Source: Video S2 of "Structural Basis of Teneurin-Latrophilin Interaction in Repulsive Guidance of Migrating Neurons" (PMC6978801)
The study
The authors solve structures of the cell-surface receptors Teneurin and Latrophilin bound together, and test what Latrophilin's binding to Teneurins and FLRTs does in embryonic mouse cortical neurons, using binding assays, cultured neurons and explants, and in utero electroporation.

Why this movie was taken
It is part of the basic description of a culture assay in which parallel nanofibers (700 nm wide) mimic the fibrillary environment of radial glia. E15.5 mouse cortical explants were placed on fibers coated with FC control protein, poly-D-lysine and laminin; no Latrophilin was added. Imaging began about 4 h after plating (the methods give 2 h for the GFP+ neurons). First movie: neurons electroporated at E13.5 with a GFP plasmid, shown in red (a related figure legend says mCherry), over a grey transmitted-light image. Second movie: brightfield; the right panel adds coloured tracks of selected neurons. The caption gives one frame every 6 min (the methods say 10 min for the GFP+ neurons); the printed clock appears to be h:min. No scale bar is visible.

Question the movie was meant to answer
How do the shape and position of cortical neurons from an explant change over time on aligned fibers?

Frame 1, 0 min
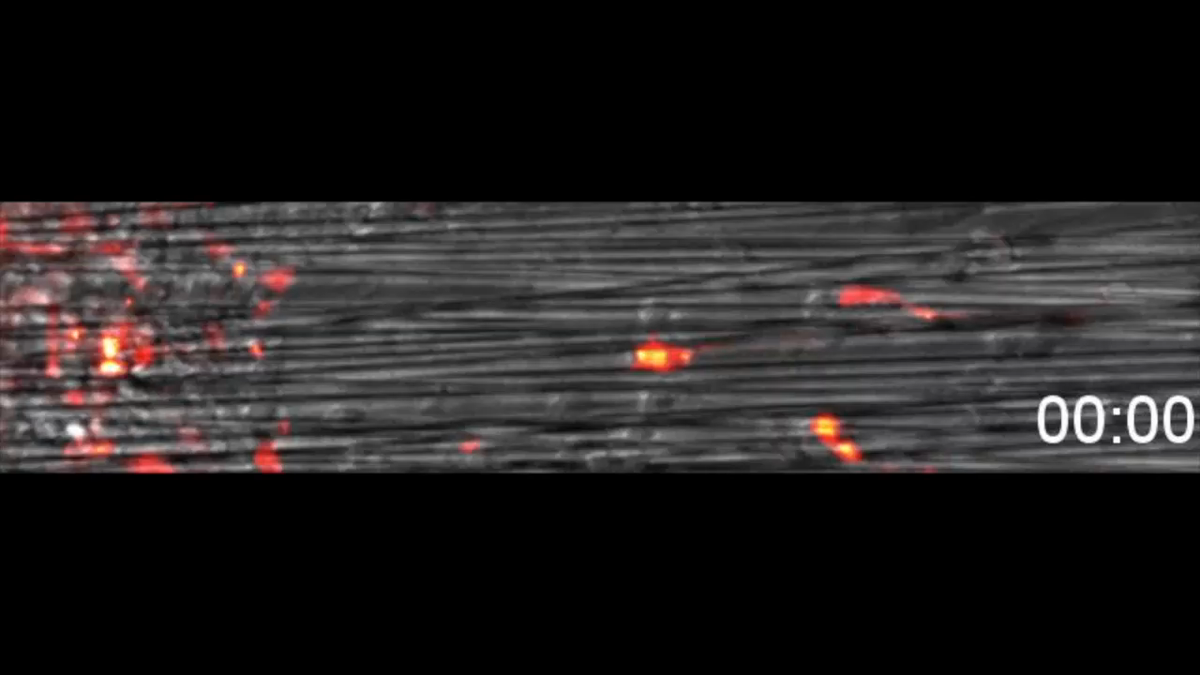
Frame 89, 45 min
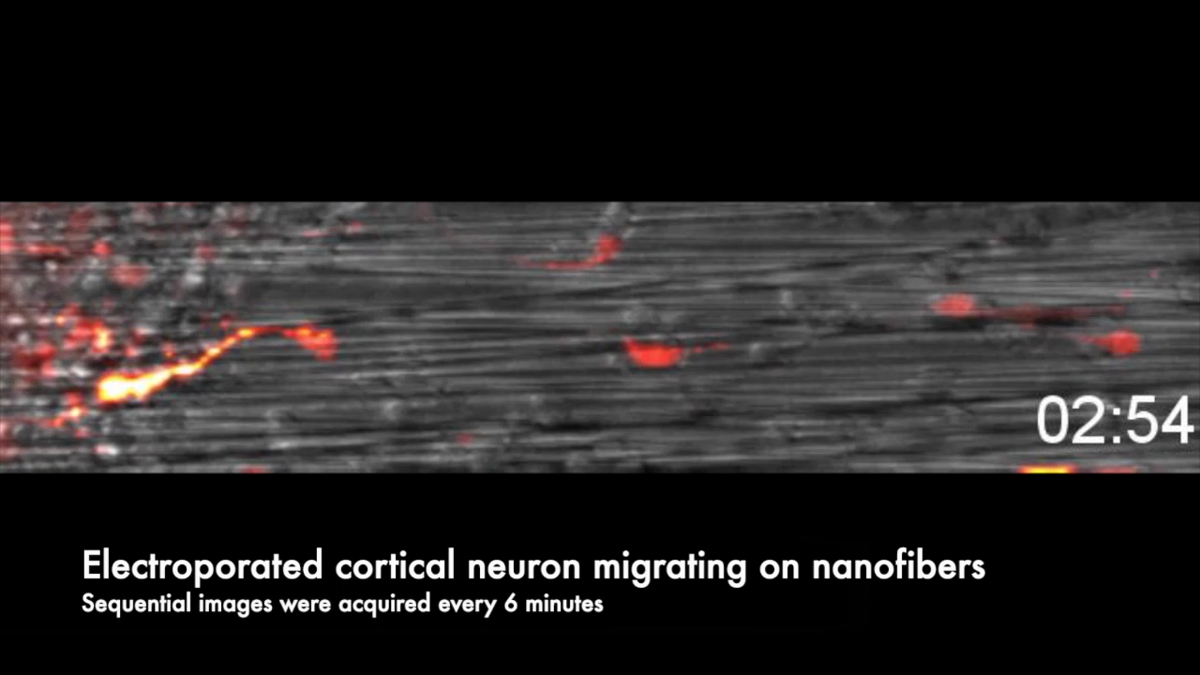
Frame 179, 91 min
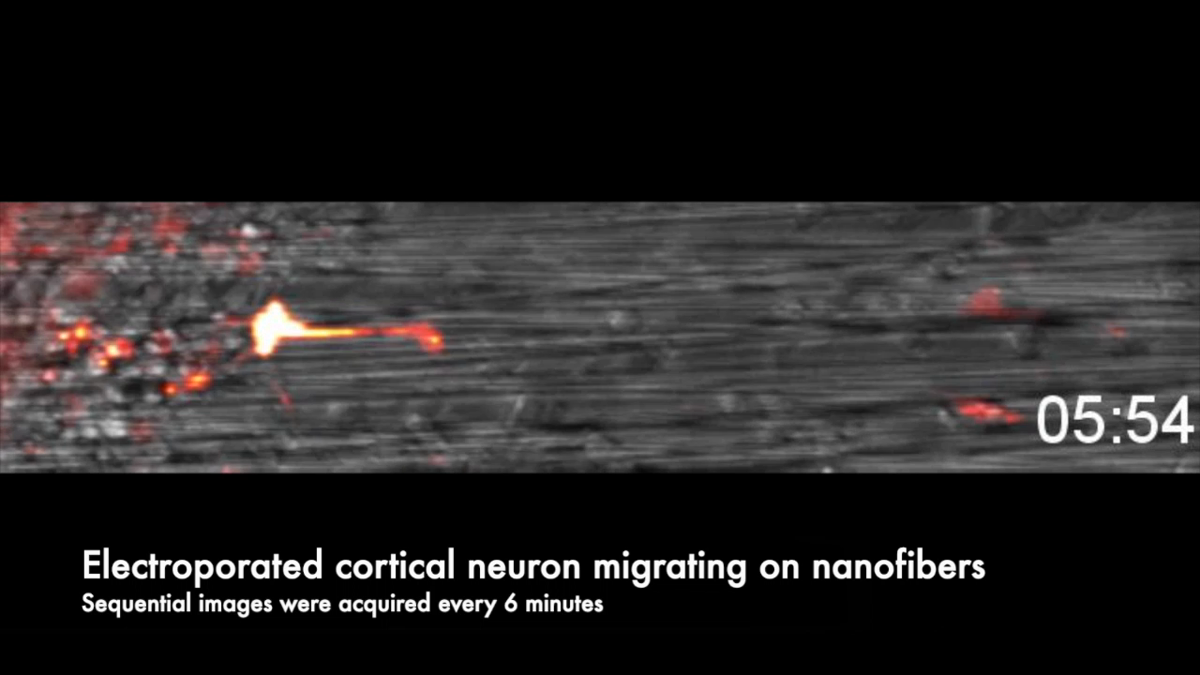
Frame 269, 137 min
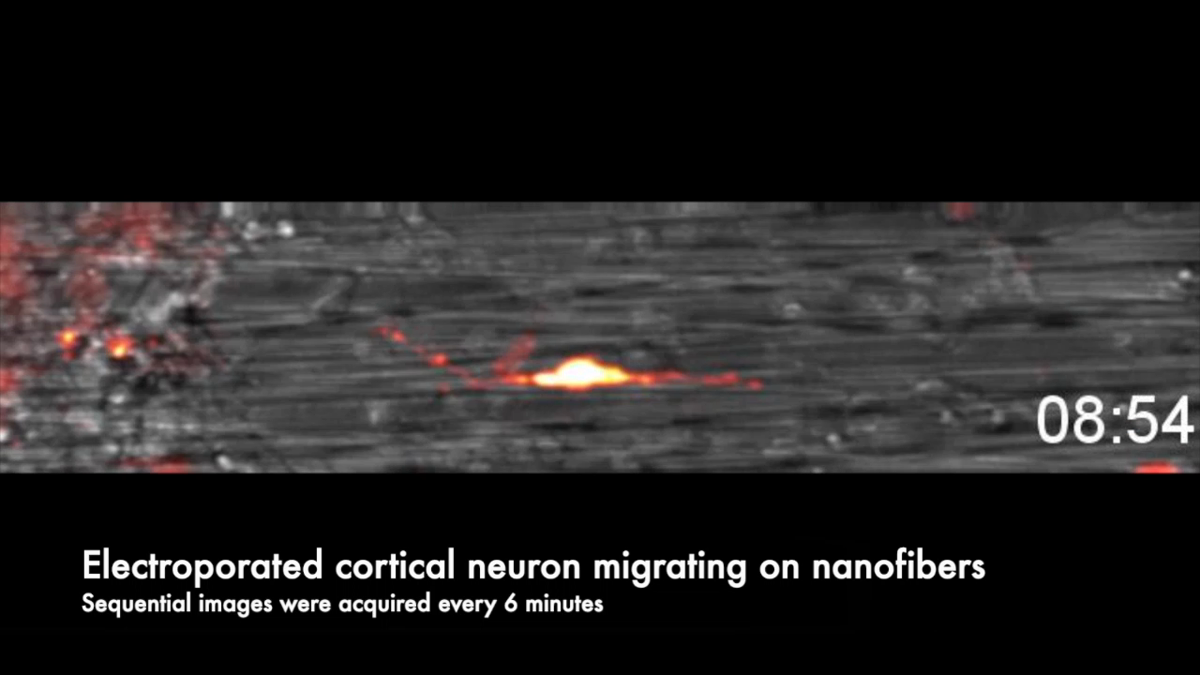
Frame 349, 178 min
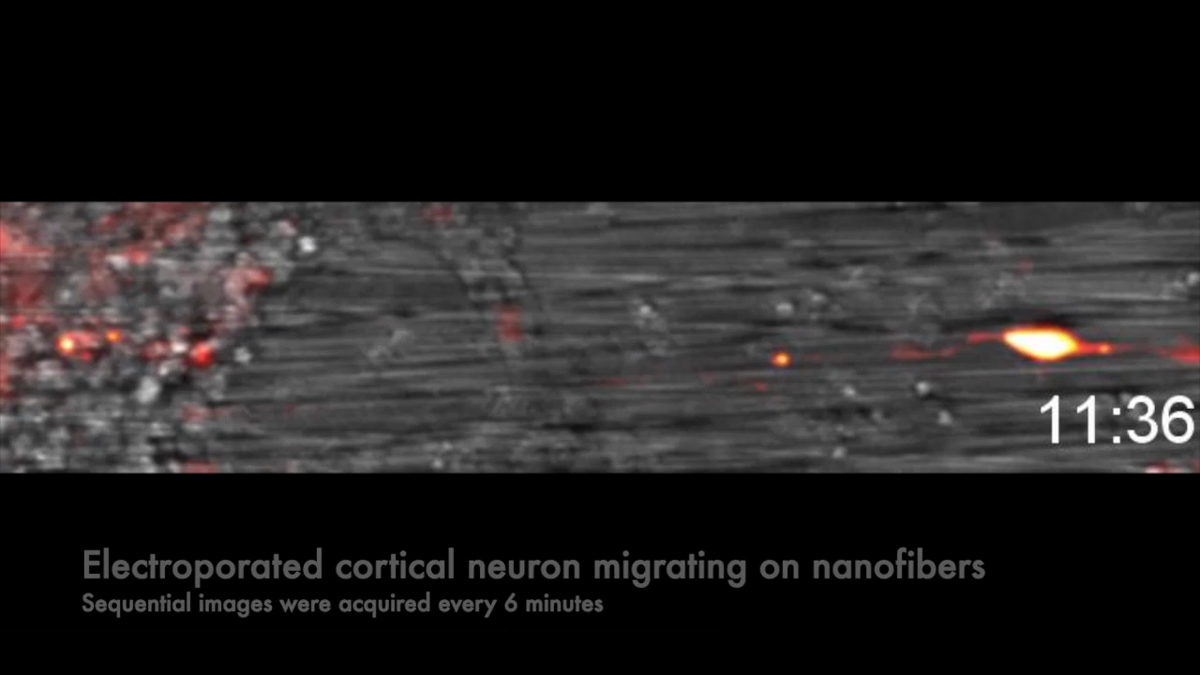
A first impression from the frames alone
The soma enters a branch, then backs out and restarts on a new axis. The soma lies inside a cross-fiber branch at 4:36. That branch had already turned outward along a fiber by 3:54. By 5:12 the soma is back near its earlier place with opposed processes, and by 5:48 a single new outward process dominates. In standard accounts, moving the soma into a branch ends the branch choice. Here the choice is undone even though the branch tip lay along the permissive axis. I infer that adhesion, centrosome position or traction was not yet committed, or that the bend in the branch could not pass or hold the nucleus. One cell only.

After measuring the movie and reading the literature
A young neuron's body enters a branch, then reverses
Before setting off along the fibers, one young cortical neuron (1 of 1 that could be followed) moved its whole cell body into a side branch, came back out within about an hour past its starting point, and left along a different process.

No marker for centrosome, nucleus or actin is present and only one cell could be followed, so what follows establishes a movement (1 of 1 cell), not a cause.

A newborn cortical neuron at the edge of an explant must change from a many-armed cell to one with a single leading process before it travels along a fiber. Here one bright neuron makes that change, and on the way its cell body goes into one arm and comes out again.

The movement is real. At 3:54 the cell body sits at the explant border with two outward arms. One crosses the fibers and has turned along a fiber at its tip. The other shrinks as the body enters the first (114 at 3:42, 5 at 4:12), so the choice at first looks normal. By 4:18 no white signal remains at the old site; the body is deepest, about 48 pixels away, at 4:36. The fibers do not shift.

Then it reverses. A separate bright spot is seen in the opposite process from 4:24. The share of bright area on that side is 12-18% at 4:30-4:42, 53% at 5:00 and 100% at 5:06. The body overshoots its start by 24-38 pixels, stands with several thin arms, and from about 5:24 builds the outward process along which it leaves.

Is this an ordinary neuronal step run the other way, bulge first and body after? It may be, and the overshoot speaks against mere recoil. But several measurements count against it. The spot sits almost where the body stood before, so it may be material left behind; it barely grows for 18 min; and signal along the fiber was already falling from 4:06. Loss of grip by the branch may have come first. The first reader's idea that the bend stopped the nucleus is weakened, though only by one later and shallower bend that the same cell passed.

How surprising is it? Fig. 4D appears to show this cell at 4 h and 5 h, labelled multipolar, with the body in similar places; the excursion falls between panels and is not mentioned in the passages read. Multipolar cortical cells are already described as changing direction, with unsteady bodies and transient thick processes, and interneurons reverse through a new process. The rule that the losing branch goes first was stated for forked interneurons. This is a clear new example of a known behaviour. The display is saturated, the frame interval is given two ways, and the two other movies opened cannot test it.

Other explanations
1. Loss of adhesion or traction in the entered branch, with recoil or pull from the other side: about 0.3, can act together with multipolar exploration. For: along-fiber signal falls from 4:06, 18 min before the opposite spot. Against: overshoot past the start, which recoil alone would not give.
2. Bend blocked or could not hold the nucleus: about 0.1. For: soma stopped just short of the bend. Against: the same cell later passed 1 of 1 examined oblique, bent process (frames 217-241), but that bend was shallower, so the test is weak.
3. Two overlapping or dividing cells: under 0.05. For: at the white threshold the two lobes are separate at 4:24-4:42 and no z-stack exists. Against: yellow-red neck joins them in the colour image, total area stays near 1000 px, one soma before and after.
4. Shape change only: rejected, white area at the old site is 0 at 4:18.
5. Drift: rejected.
6. Push from neighbours at the explant edge: about 0.05, untested.

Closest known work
NEAREST: PMC4389351 (review; opened). Same: multipolar cortical cells lack stable front-rear polarity, have unsteady somata and form transient thick processes used to change direction (citing Sakakibara 2014, not opened). Left as new: only the fine time course of one soma entering a fiber-aligned branch and leaving it, on nanofibers.
PMC4231986 (review; opened). Same: frequent direction changes. Differs: no branch back-out in the passages read.
PMC10695954 (interneurons; opened). Same: new process from soma or swelling is chosen, old leading process retracts, polarity reverses. Differs: cell type, flat co-culture; for forked leading processes the losing branch retracts before nucleokinesis.
PMC7642122 (opened) and PMC5532600 (opened): swelling or dilation before soma movement in migrating neurons; no such reversal in the passages read.
PMC6740853 (Tabata and Nakajima 2003): could not be opened, and may already show it.

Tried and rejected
Drift: none across fibers. Overlapping cells: not supported by area balance, not fully excluded. Shape change only: rejected. Bend as barrier: weakened by 1 later, shallower bend. My earlier statement that the lobes were joined by a neck throughout was too strong: at the white threshold they are separate at 4:24-4:42. My earlier reading that the bulge came before loss of the branch is withdrawn: branch signal fell first. Repeats elsewhere: resolution too low. No reversal rate derived from the tracks. Ten searches found no exact match in titles, abstracts or passages read, which is not proof of absence.

